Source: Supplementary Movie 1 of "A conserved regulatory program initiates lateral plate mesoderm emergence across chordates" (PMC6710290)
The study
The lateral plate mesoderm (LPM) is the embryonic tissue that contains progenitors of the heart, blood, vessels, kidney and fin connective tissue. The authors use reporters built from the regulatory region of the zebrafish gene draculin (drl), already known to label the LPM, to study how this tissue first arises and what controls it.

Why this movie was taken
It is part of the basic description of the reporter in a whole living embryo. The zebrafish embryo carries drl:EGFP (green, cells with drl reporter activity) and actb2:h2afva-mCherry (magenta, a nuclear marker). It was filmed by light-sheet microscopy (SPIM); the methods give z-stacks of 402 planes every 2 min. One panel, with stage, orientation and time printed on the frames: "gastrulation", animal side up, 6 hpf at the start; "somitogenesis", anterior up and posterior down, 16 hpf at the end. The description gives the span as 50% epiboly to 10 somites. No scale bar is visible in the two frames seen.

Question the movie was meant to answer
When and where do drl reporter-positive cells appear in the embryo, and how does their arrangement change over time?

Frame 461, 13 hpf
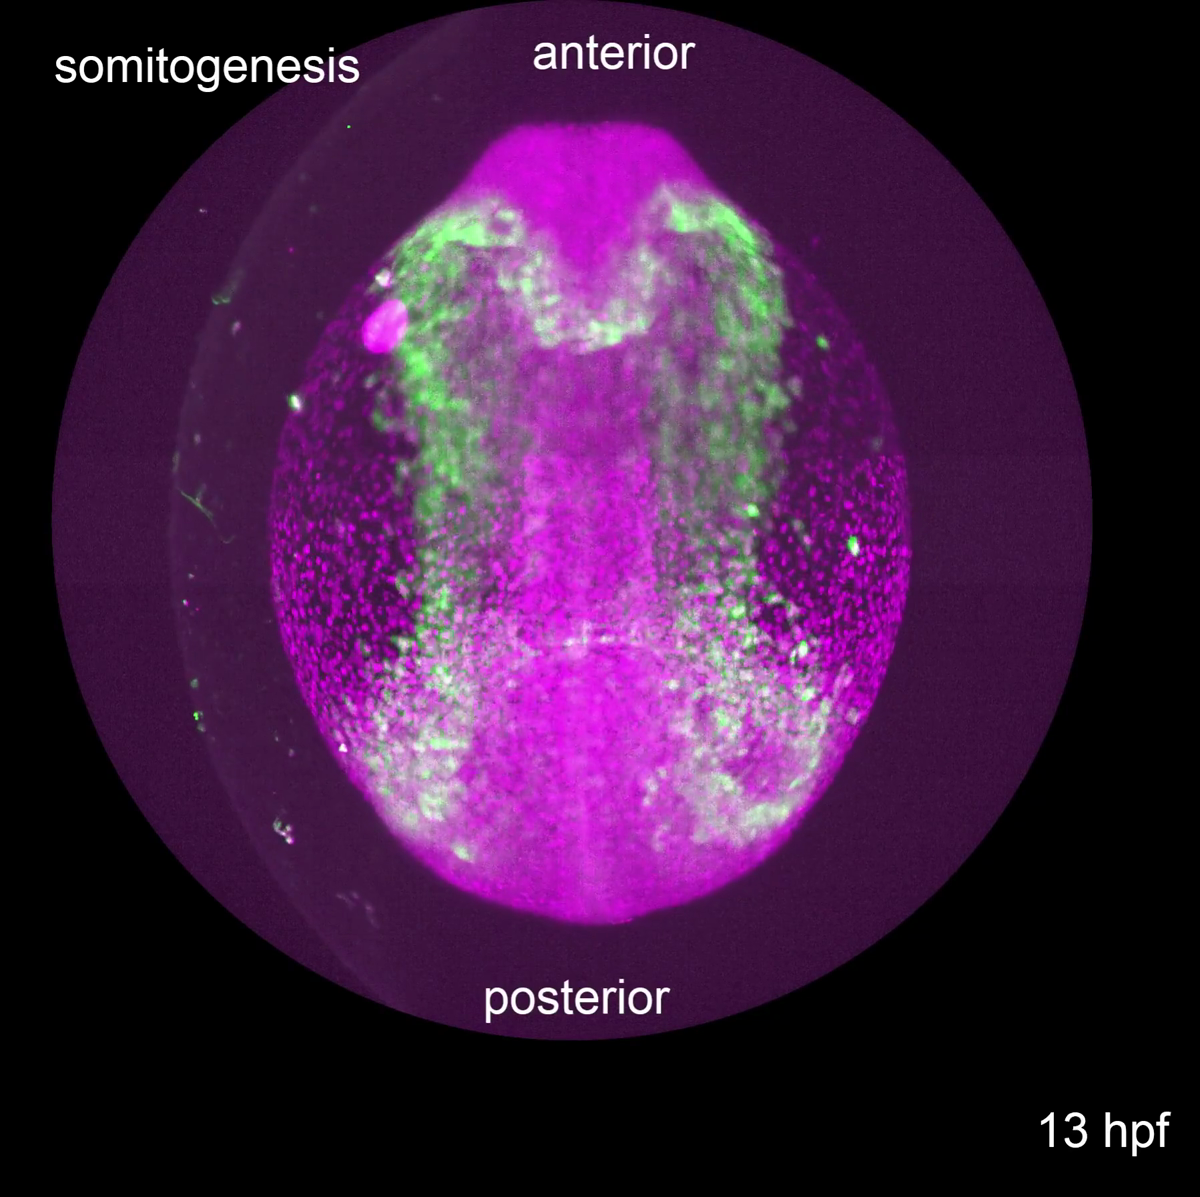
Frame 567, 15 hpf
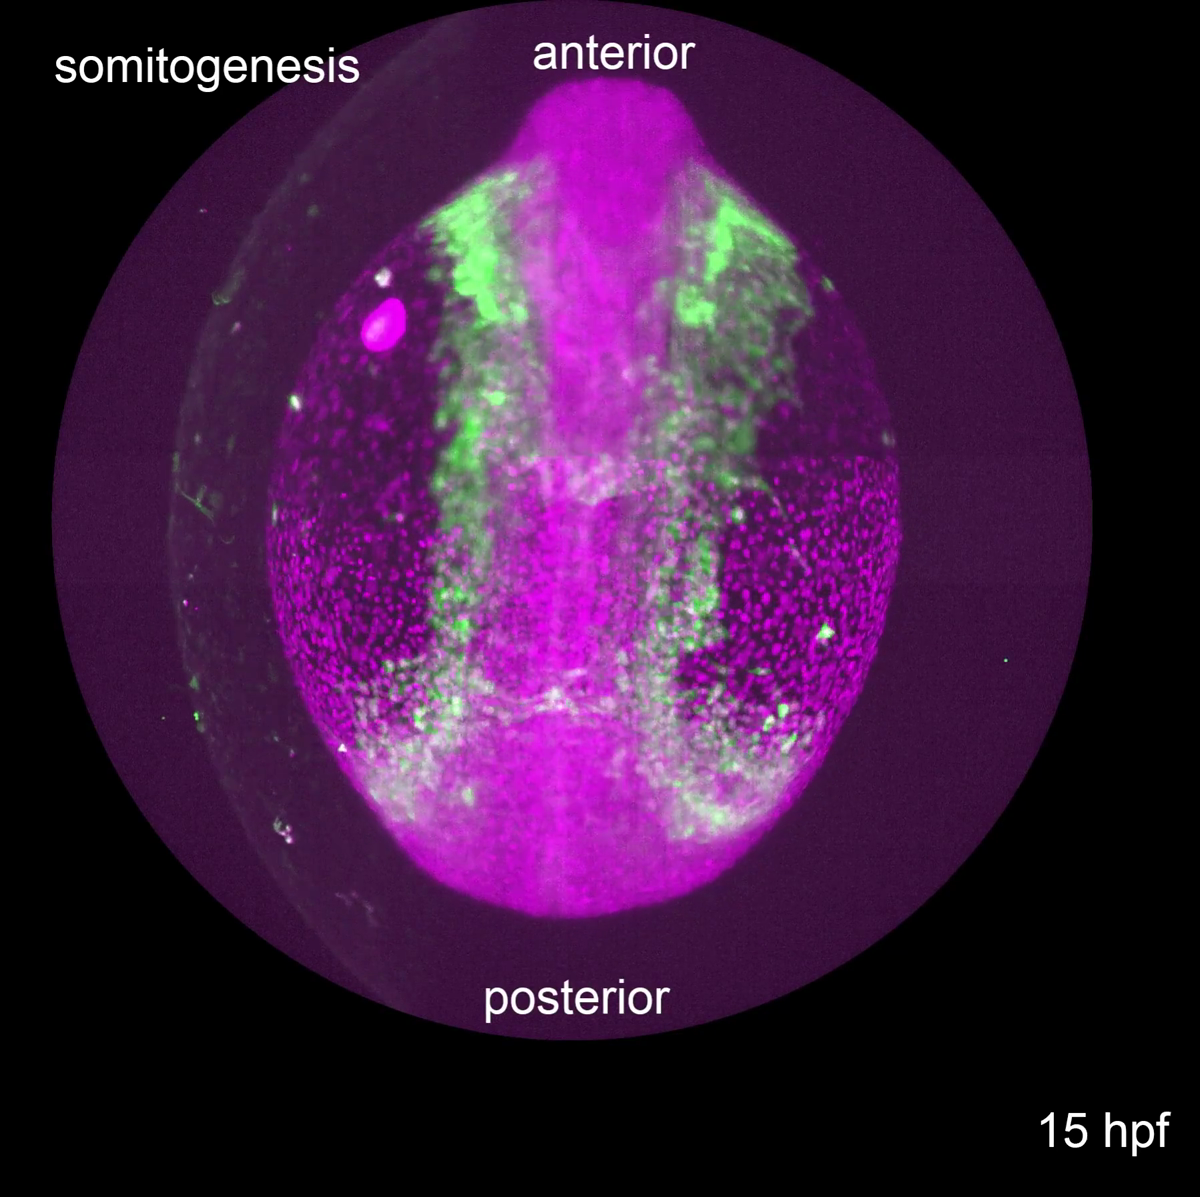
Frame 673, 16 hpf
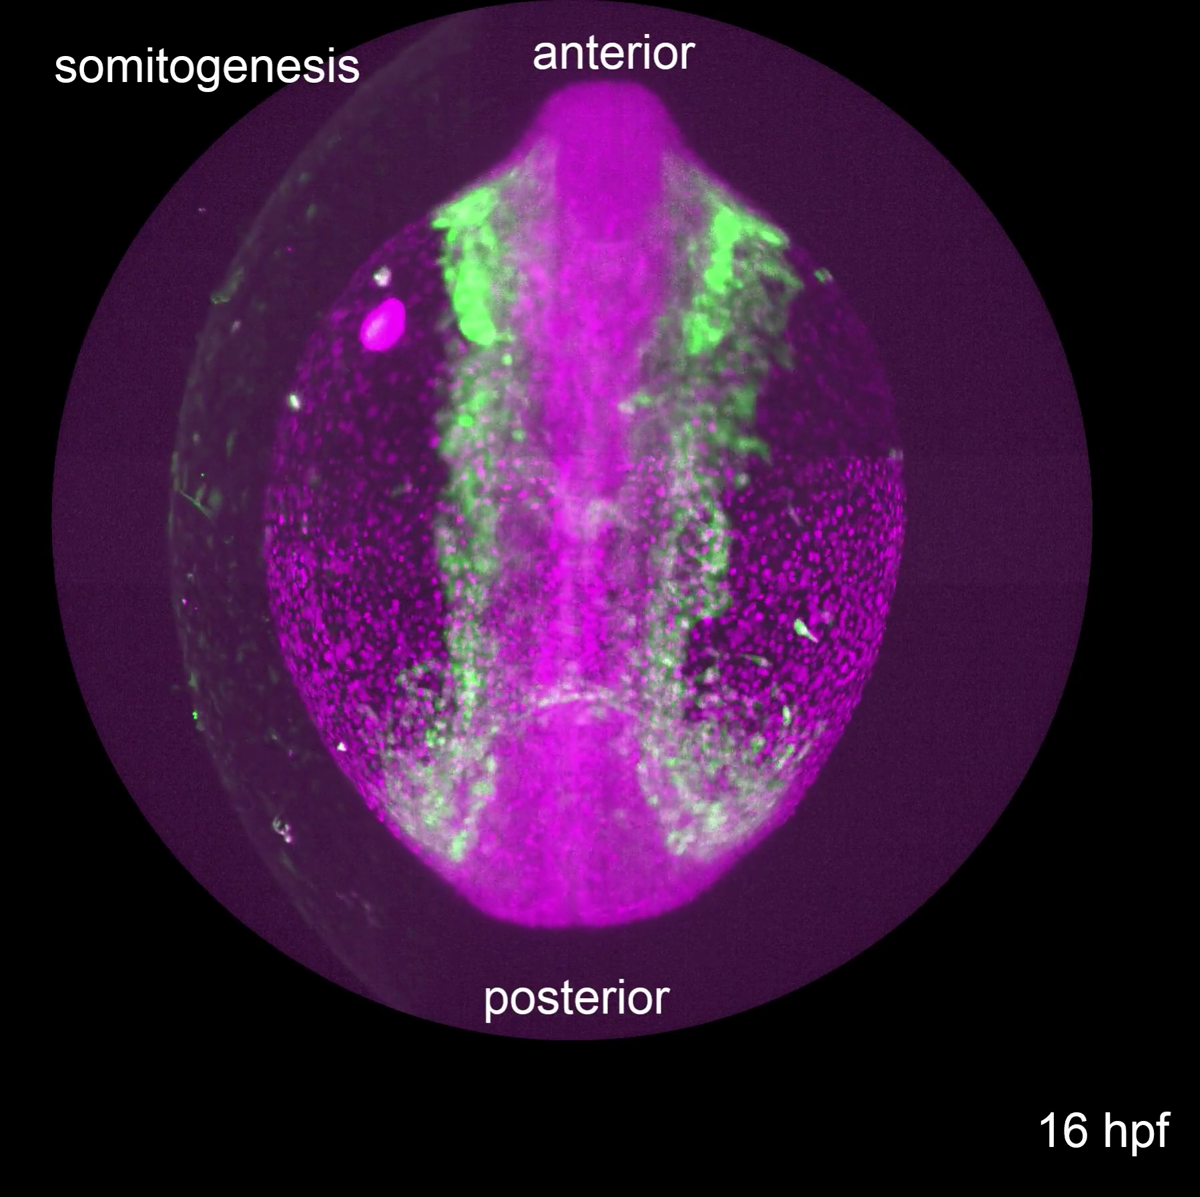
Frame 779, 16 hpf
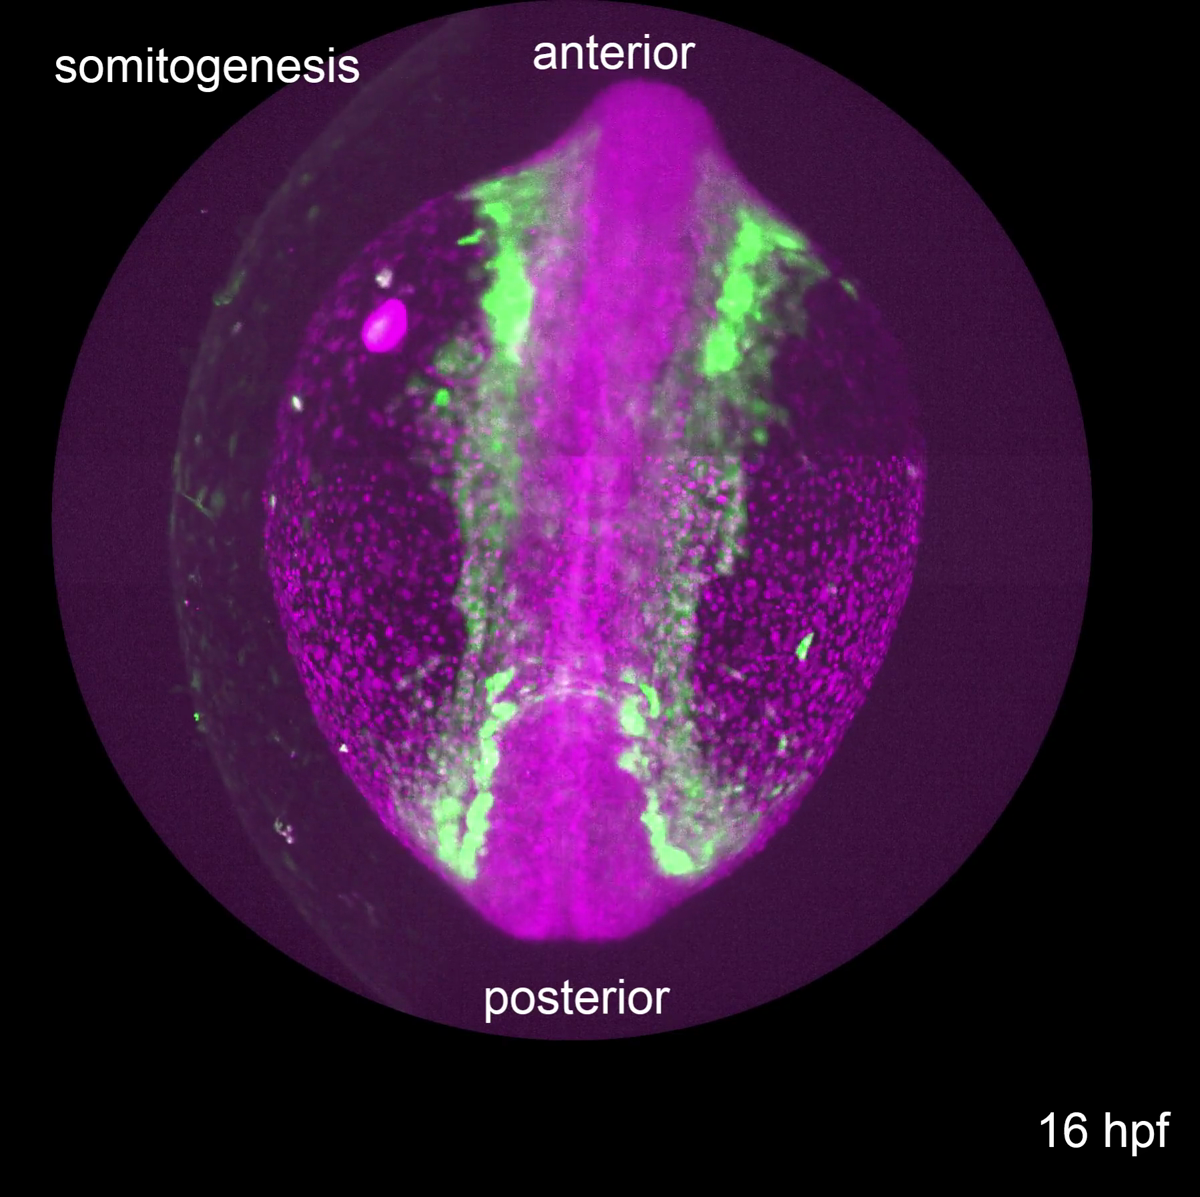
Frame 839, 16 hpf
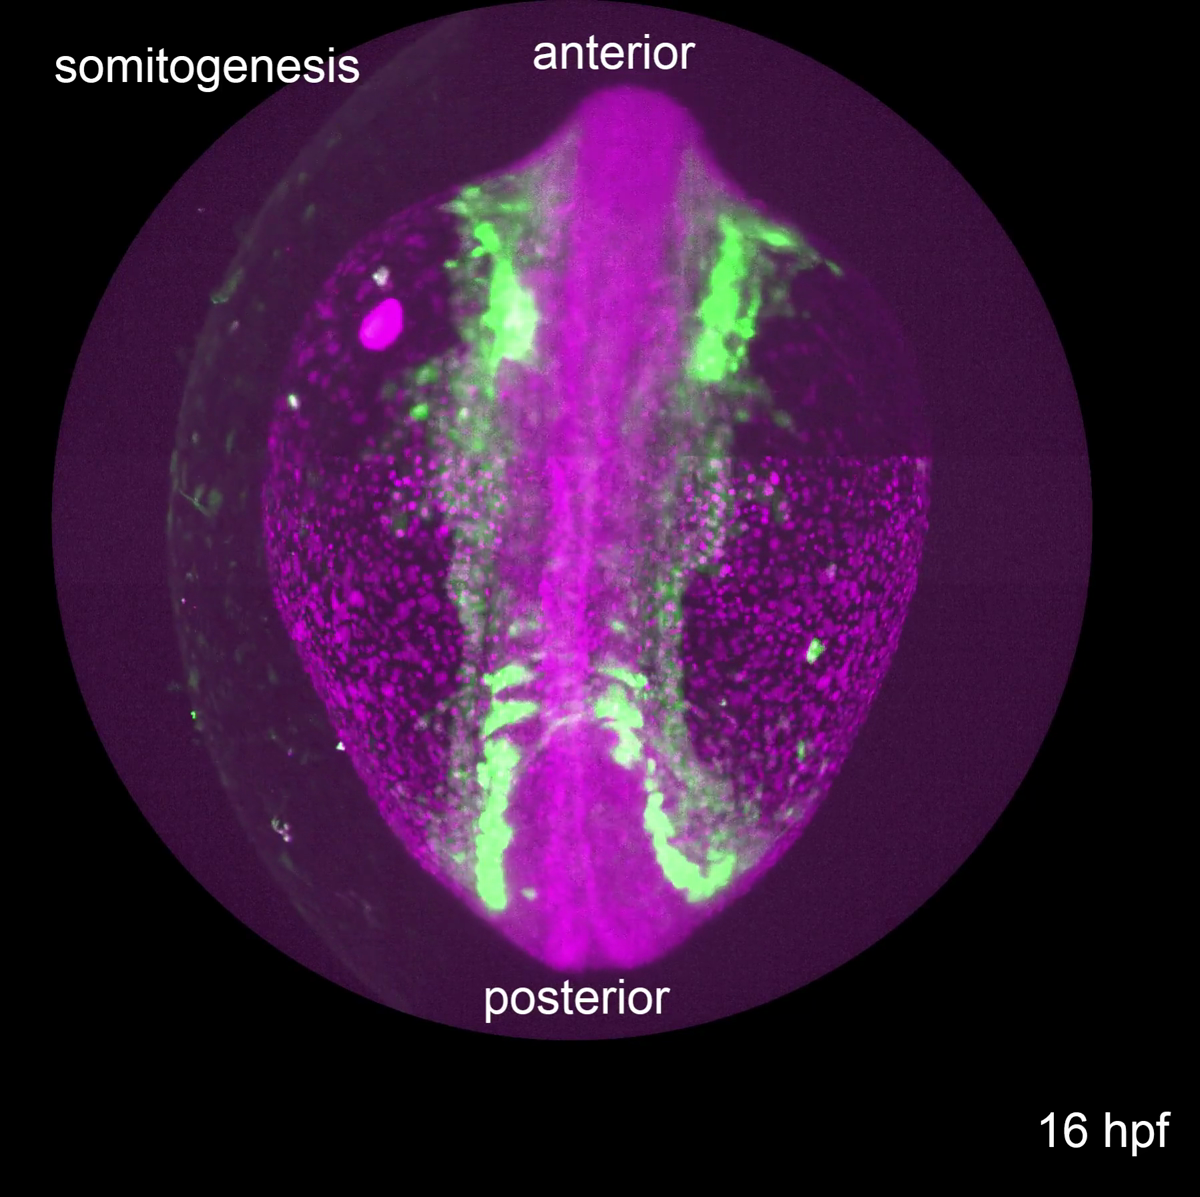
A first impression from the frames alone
High drl reporter activity begins hours later in the posterior lateral plate than in the anterior. Seen: the anterior patches become intensely bright by about 479-503, whereas the posterior medial edges stay at band level until about 695-719 and then brighten on both sides nearly together. Established: early blood and vessel regulators are expressed in both anterior and posterior lateral plate from early somitogenesis. Inference: the reporter's late high phase may therefore need a second, regionally timed input and not simply the shared haemato-vascular program. Packing adds to brightness, but the posterior rise is sharply local while neighbouring cells remain dim. Different optical depth could alter apparent intensity, but does not easily explain a delayed rise.

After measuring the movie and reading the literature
Late posterior glow: long lag not repeated
In one embryo the front blood-and-vessel patches glow brightly hours before the rear stripes, but in a second movie of the same reporter the lag is minutes to about an hour and a half depending on where it is measured, and the paper already shows that separate DNA elements drive front and rear glow.

Not tested, and not testable here: EGFP per cell, nascent drl transcript, and cause. What follows rests on two drl:EGFP movies.

The lateral plate first glows as one continuous band. During somitogenesis the regions that will make blood and vessels become brighter: a pair of patches beside the head, and a narrow stripe along each inner edge of the posterior plate. The first reader saw the patches brighten hours before the stripes and proposed a second, regionally timed input.

In Movie 1 the order is real on both sides of one embryo: anterior half-rise at frames 423/447, posterior at 709/745. The step-like onset is not. Posterior inner-edge green bottoms near frames 541-561 and then climbs smoothly, long before it looks bright. Nuclear signal there stays roughly flat, so crowding alone is a poor explanation. Green is heavily clipped, and the printed clock freezes from frame 603, so '4.7 h' is an extrapolation. By eye match to Fig. 1c,d the interval is about 5 to 10 somites, normally about 2.5 h at 28.5 degrees (established knowledge); slow development of this embryo is inferred.

The size of the lag does not repeat in the one movie that can test it. In Movie 2, where the whole posterior loop is unrolled, half-rise lags are 26 and 5 frames, about 50 and 10 min, and the inner edge is already rising by frame 205-213. Two measurements go the other way: one Movie 2 window lags about 1.6 h on the top side, and Movie 4's drl:mCherry rises anterior-first, though contaminated by sox17 signal. A short delay is therefore alive. A long one is disfavoured by Movie 2, by bright posterior stripes at 9 somites in Fig. 1i, and by reported endogenous drl in intermediate mesoderm at 3-6 somites.

The regulatory idea is already the paper's: an early pan-plate enhancer fading between 5 and 10 somites, a proximal element active in both territories from 5-7 somites, and an upstream fragment active only posteriorly. Movie 1's posterior dip then rise would fit a handover between such elements, but nobody has shown that link here.

I judge the observation partly confirmed and the need for a new regionally timed input not supported. What remains new is a modest, unquantified offset and dip, of low interest. A destabilised reporter with drl in situ at 3-12 somites would settle it.

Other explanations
These are not mutually exclusive.

1. Genuine short posterior delay (up to about 2-3 somites) from independent ALPM and PLPM elements: fits Movie 2 and Fig. 3b; about 50%.

2. Genuine multi-hour delay needing a new regionally timed input: for it, Movie 1's two sides and, weakly, Movie 4; against it, Movie 2, Fig. 1i and drl in situ at 3-6 somites. About 5-10%.

3. Packing with unchanged EGFP per cell: for it, the left ridge narrows; against it, flat magenta and rising unclipped peak green. Not testable per cell; about 10% as main cause.

4. View angle, depth or stitching: the seam step is only about 3 grey levels, but the posterior stripe lies near the limb and converges towards the midline, so it may come into clearer view; about 20% as a major contributor to the lag.

5. Display clipping: distorts amplitude and hides later anterior rise; cannot create the posterior onset.

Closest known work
Nearest: PMC6710290 (source, opened). Same reporter; region-specific late activity attributed to separate elements; lag not quantified.

PMC4560818 (opened): drl:EGFP pan-LPM band resolves into anterior and posterior territories; 12 ss recombination restricted to circulatory lineages. Onset not compared.

PMC2996988 (opened): endogenous drl in intermediate mesoderm at 3-6 somites. Argues against a late posterior start; transcript, not EGFP; text read, figure not viewed.

PMC3281886 (opened): anterior hemangioblast genes begin at 3-5 somites; no drl.

PMC12010910 (opened): ALPM myeloid versus PLPM erythroid and vascular fates; no drl timing.

Left as new: only the size of the anterior-posterior onset offset and the posterior dip before the rise, from one or two embryos.

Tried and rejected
Whole-region summed green was insensitive because lateral cells leave as the stripe brightens. The first Movie 2 measurement included the ALPM/PLPM text labels and was redone with a mask. Movie 2 after frame 288 was left out of onset fits because edge detection jumped near frames 290 and 322; the images are continuous there. Absolute thresholds in Movie 2 (posterior bottom passes 230 at frame 248, anterior bottom at 341) were set aside as baseline-dependent, although they favour posterior-first. Movie 4 was set aside for sox17 overlap, although it favours anterior-first. Repeated frames every 30 look like frame-rate conversion. Searches 23, 33, 34 and 37 returned no paper timing drl anterior against posterior.

